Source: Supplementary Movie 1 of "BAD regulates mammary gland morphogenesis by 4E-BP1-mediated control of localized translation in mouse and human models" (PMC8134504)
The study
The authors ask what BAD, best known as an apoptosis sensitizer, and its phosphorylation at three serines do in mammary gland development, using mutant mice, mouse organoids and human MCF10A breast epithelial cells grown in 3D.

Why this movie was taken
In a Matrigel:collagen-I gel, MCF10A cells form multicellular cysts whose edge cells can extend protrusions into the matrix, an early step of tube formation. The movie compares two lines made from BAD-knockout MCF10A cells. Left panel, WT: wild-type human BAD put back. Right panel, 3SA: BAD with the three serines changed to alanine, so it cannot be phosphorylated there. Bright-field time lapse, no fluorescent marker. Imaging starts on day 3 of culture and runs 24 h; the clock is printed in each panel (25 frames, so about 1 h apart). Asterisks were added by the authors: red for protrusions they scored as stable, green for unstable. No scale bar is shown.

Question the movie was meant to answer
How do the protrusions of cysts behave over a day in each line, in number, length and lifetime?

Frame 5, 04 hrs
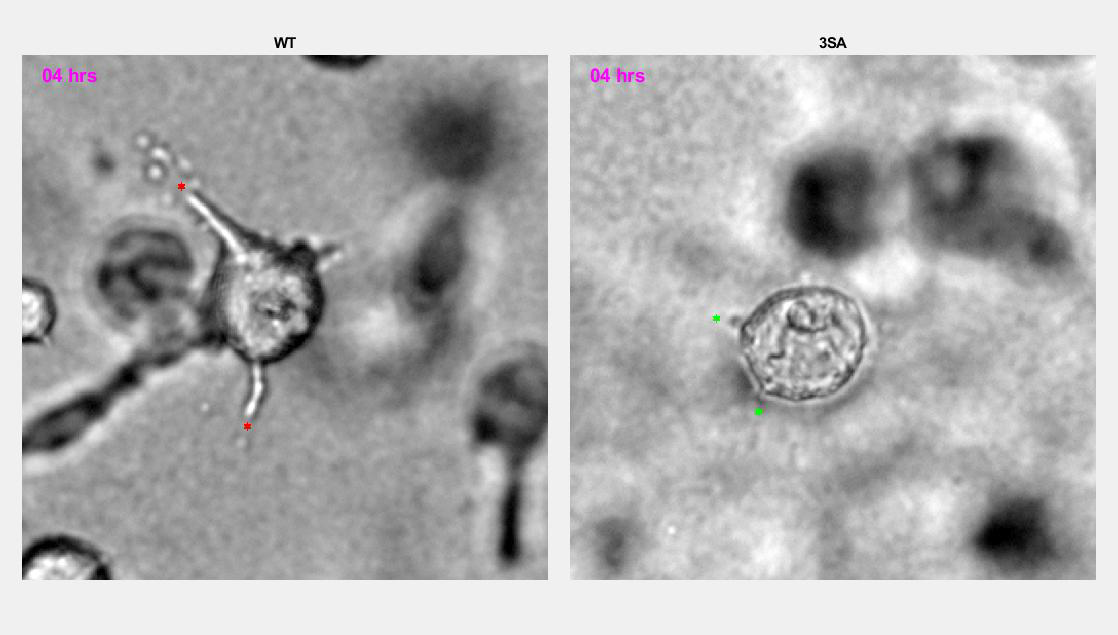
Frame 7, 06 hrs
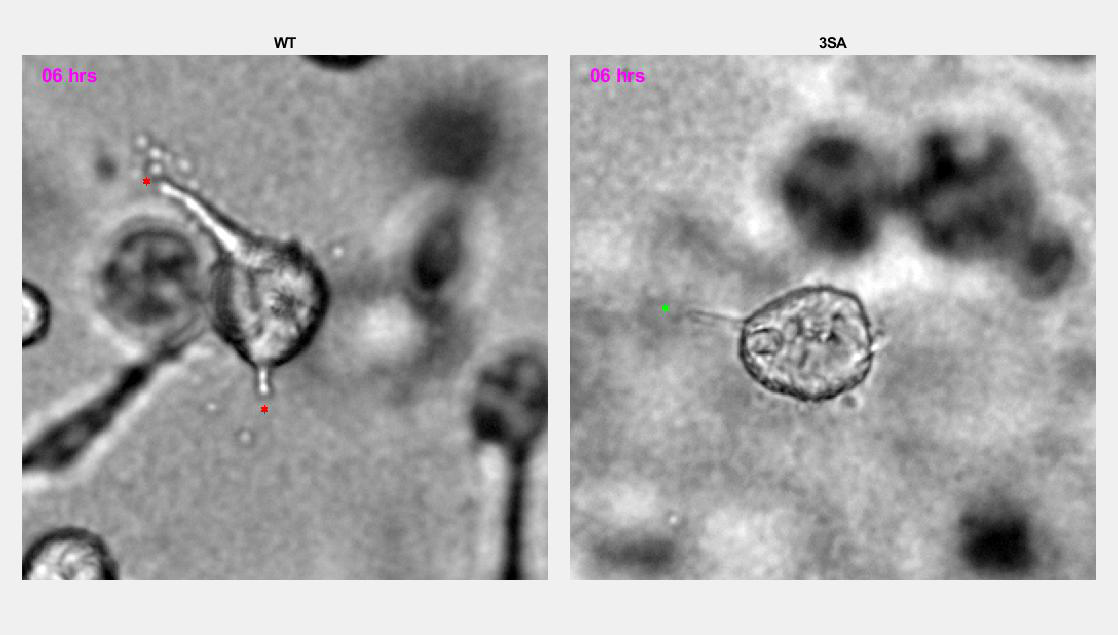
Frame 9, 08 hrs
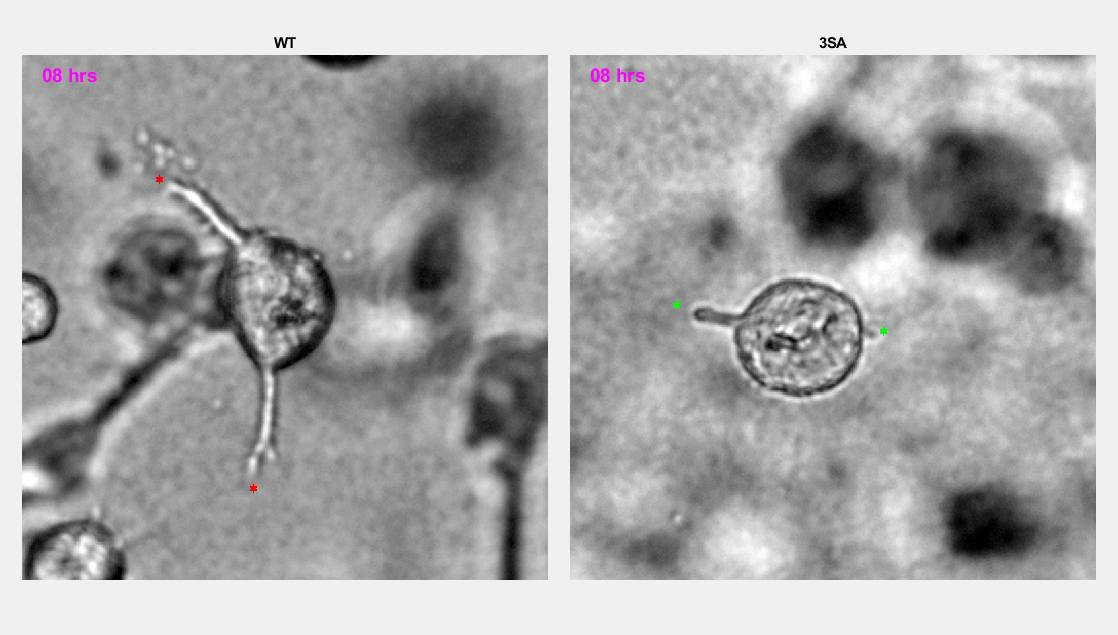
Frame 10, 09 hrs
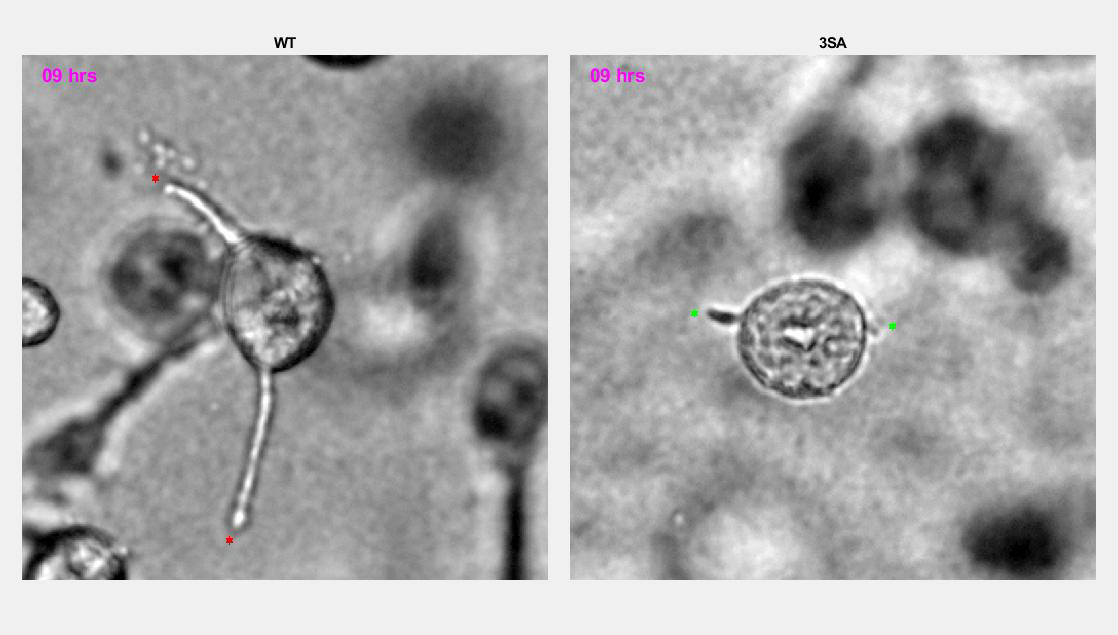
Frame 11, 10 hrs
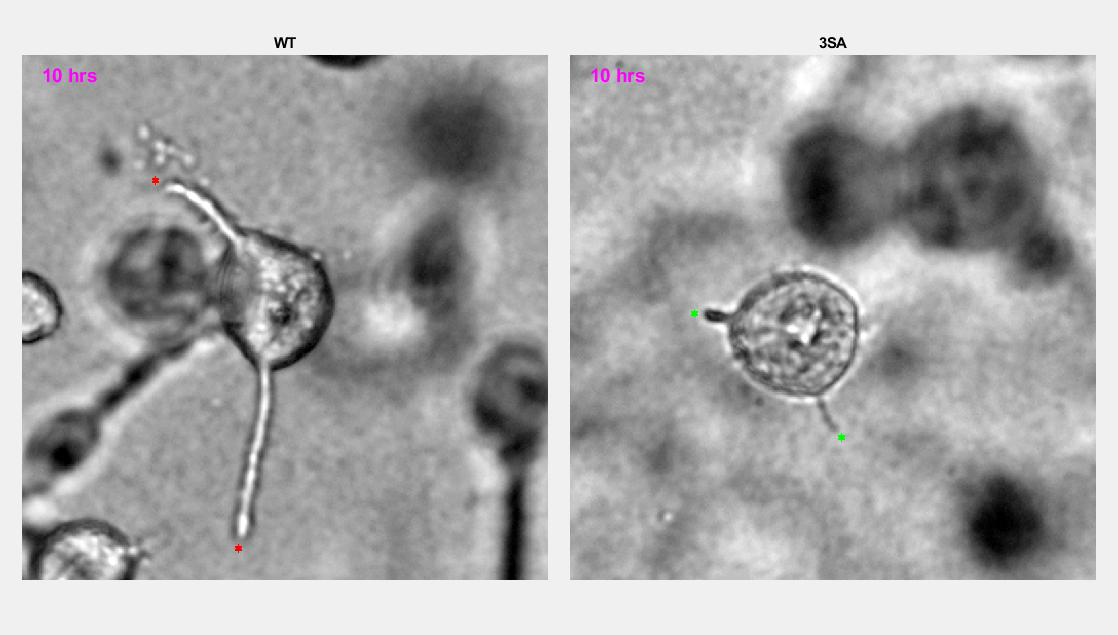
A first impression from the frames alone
The 3SA cyst's contents keep shifting, and late on its bright space circles past a fixed protrusion site. Seen: contents differ almost hourly from 2 to 8 h. A bright space is near the centre at 9-13 h, moves off-centre at 14-18 h, spreads into a cleft at 19 h, then shifts from the side opposite the stub toward the lower edge at 20-24 h. The side stub keeps its bearing until it disappears by 24 h. The shaft-bearing WT cyst seems to change less inside after about 10 h. Known: MCF10A acini can rotate in 3D culture. Inference: cells in the 3SA cyst may circulate or rotate, loosening short protrusions, while anchored WT shafts may act as tethers. Failed protrusions could then be partly a consequence of motion rather than only of weak tips. Focus drift, or cavities opening and closing, could mimic this.

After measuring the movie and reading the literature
A mutant breast cyst's inner space shifts position
In one mutant breast-cell cyst (1 of 11 cysts examined) a bright inner space forms near the middle, moves to one side and then shifts part of the way round while a protrusion site stays put; sustained rotation was not detected at one image per hour, and mutant interiors did not turn more often than normal ones.

The proposed mechanism could not be tested directly: there is no nuclear label, volume, fast imaging or perturbation. Indirect tests came out against it.

MCF10A cysts in a mixed gel send protrusions into the matrix. The first reader proposed that cells in the 3SA cyst circulate and loosen protrusions, while anchored shafts hold WT cysts still.

The description largely holds, for one cyst. A bright space appears near the centre at 9 h, lies to the right at 15-20 h, and moves from about -30 to -65 degrees at 21-24 h. A protrusion site on the left keeps its bearing, 159-172 degrees, from 4 to 23 h, although it may hold two successive protrusions. "Circles" is too strong: the continuous part is about 35 degrees, after a cleft-like stage across which the space cannot be followed securely.

If the interior rotated, other contents should turn too. Whole-interior matching found no confident turn in 24 steps in either cyst. Local fits with the bright space masked found acceptable turns in 2 of 24 steps in 3SA and 3 of 24 in WT; the same fit recovered imposed 10-degree turns in 14 of 15 trials in 3SA, though it failed more often at 15 degrees with heavy noise. Against this, the fits at 20-24 h are all weakly clockwise, totalling about 27 degrees, so brief partial turning in this cyst remains possible.

WT looks steadier in this movie (0.66 against 0.51 in the second half), but the difference does not repeat. Over 11 cysts, acceptable turns occur in 16 of 118 WT steps and 24 of 141 3SA steps, and interior persistence overlaps between the lines. A drug-treated WT cyst with long stable protrusions turned in 7 of 23 steps and a 3SA cyst with unstable protrusions in none of 24. Some cysts go the other way, so no simple rule emerges. With few cysts, differing focus and some drug or shRNA treatments, a small genotype effect is not excluded.

The best reading is cavities opening, merging and shifting as cells rearrange, partly modified by focus. That the space is a cavity is inferred. Fast or out-of-plane rotation is not excluded.

The source paper reports protrusion frequency, length and lifetime, adhesions and local translation, not interior motion. The nearest opened paper shows persistent rotation in human mammary alveoli; another mentions rotational movement in acinar formation. What is left as new is a description of one cyst. Labelled nuclei imaged in volume every few minutes would settle it.

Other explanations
1. Intermittent partial turning of inner cells within a fixed boundary, about 20%. For: late clockwise drift, rotation known in mammary cultures. Against: weak fits, changing sign, possibly opposite sense early. Brief turns also occur in other cysts of both lines.
2. Fast or out-of-plane rotation missed at 1 h, about 10%. For: speeds up to 1 um/min are reported elsewhere. Against: unrotated hourly correlation reaches 0.5-0.78 in some steps after 12 h. Not excluded, because decorrelated motion cannot be matched.
3. Focus drift alone, about 5%. For: rim and stub contrast change between early and late frames. Against: bottom rim contrast is fairly steady at 18-22 h while the space moves.
Motion as the CAUSE of protrusion loss, with WT shafts as tethers: below 5%. Test needed (perturbation) not possible. Counts against it: turn frequency is 14% WT and 17% 3SA; the WT + ABT-737 cyst with long red-marked protrusions had acceptable turns in 7 of 23 steps, among the most, while the 3SA control-shRNA cyst with unstable protrusions had 0 of 24. For it, weakly: the 3SA + z-VAD cyst with unstable protrusions had 9 of 23 and WT control shRNA 0 of 24.

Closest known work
Nearest: PMC10903482 (opened), human mammary organoids; persistent alveolar rotation, back-and-forth motion in branches. Same: collective motion in mammary 3D culture. Differs: primary cells, nuclei imaged, persistent rotation, no BAD and, in the passages read, no link to protrusion loss.
PMC3972096 (opened): MCF10A in collagen:Matrigel; mentions rotational movement during acinar formation and that Matrigel limits protrusions; in the passages read, no test of one against the other.
PMC8115695 (opened by word search, no match; abstract): back-and-forth motion in human mammary branches.
PMC9563482 (opened by word search, no match): MCF10A acini and protrusions.
The PNAS papers on acinar rotation that I recall could not be opened.
Left as new: only a description of one cyst whose bright space moves while a protrusion site stays fixed; no new mechanism.

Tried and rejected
Whole-interior rotation registration, 11 cysts: only 1 step in all cysts passed (3SA, Movie 3); imposed 15-45 deg turns recovered in every trial by a simpler version without shift search. Median patch flow: alternating signs; 15 deg recovered in 3/5 for 3SA. Masked rotation-plus-translation fit: 14% of WT and 17% of 3SA steps, controls in a check. Interior persistence as a genotype difference: Movie 1 only; for the small Movie 2 3SA cyst lag-1 equals the far-lag floor (0.28), so it is uninformative. Automatic cavity detector: flagged only 1 frame in the cyst where the cavity is plain, so its null elsewhere is not counted. One larger control run returned no output. Automatic outlines imperfect.

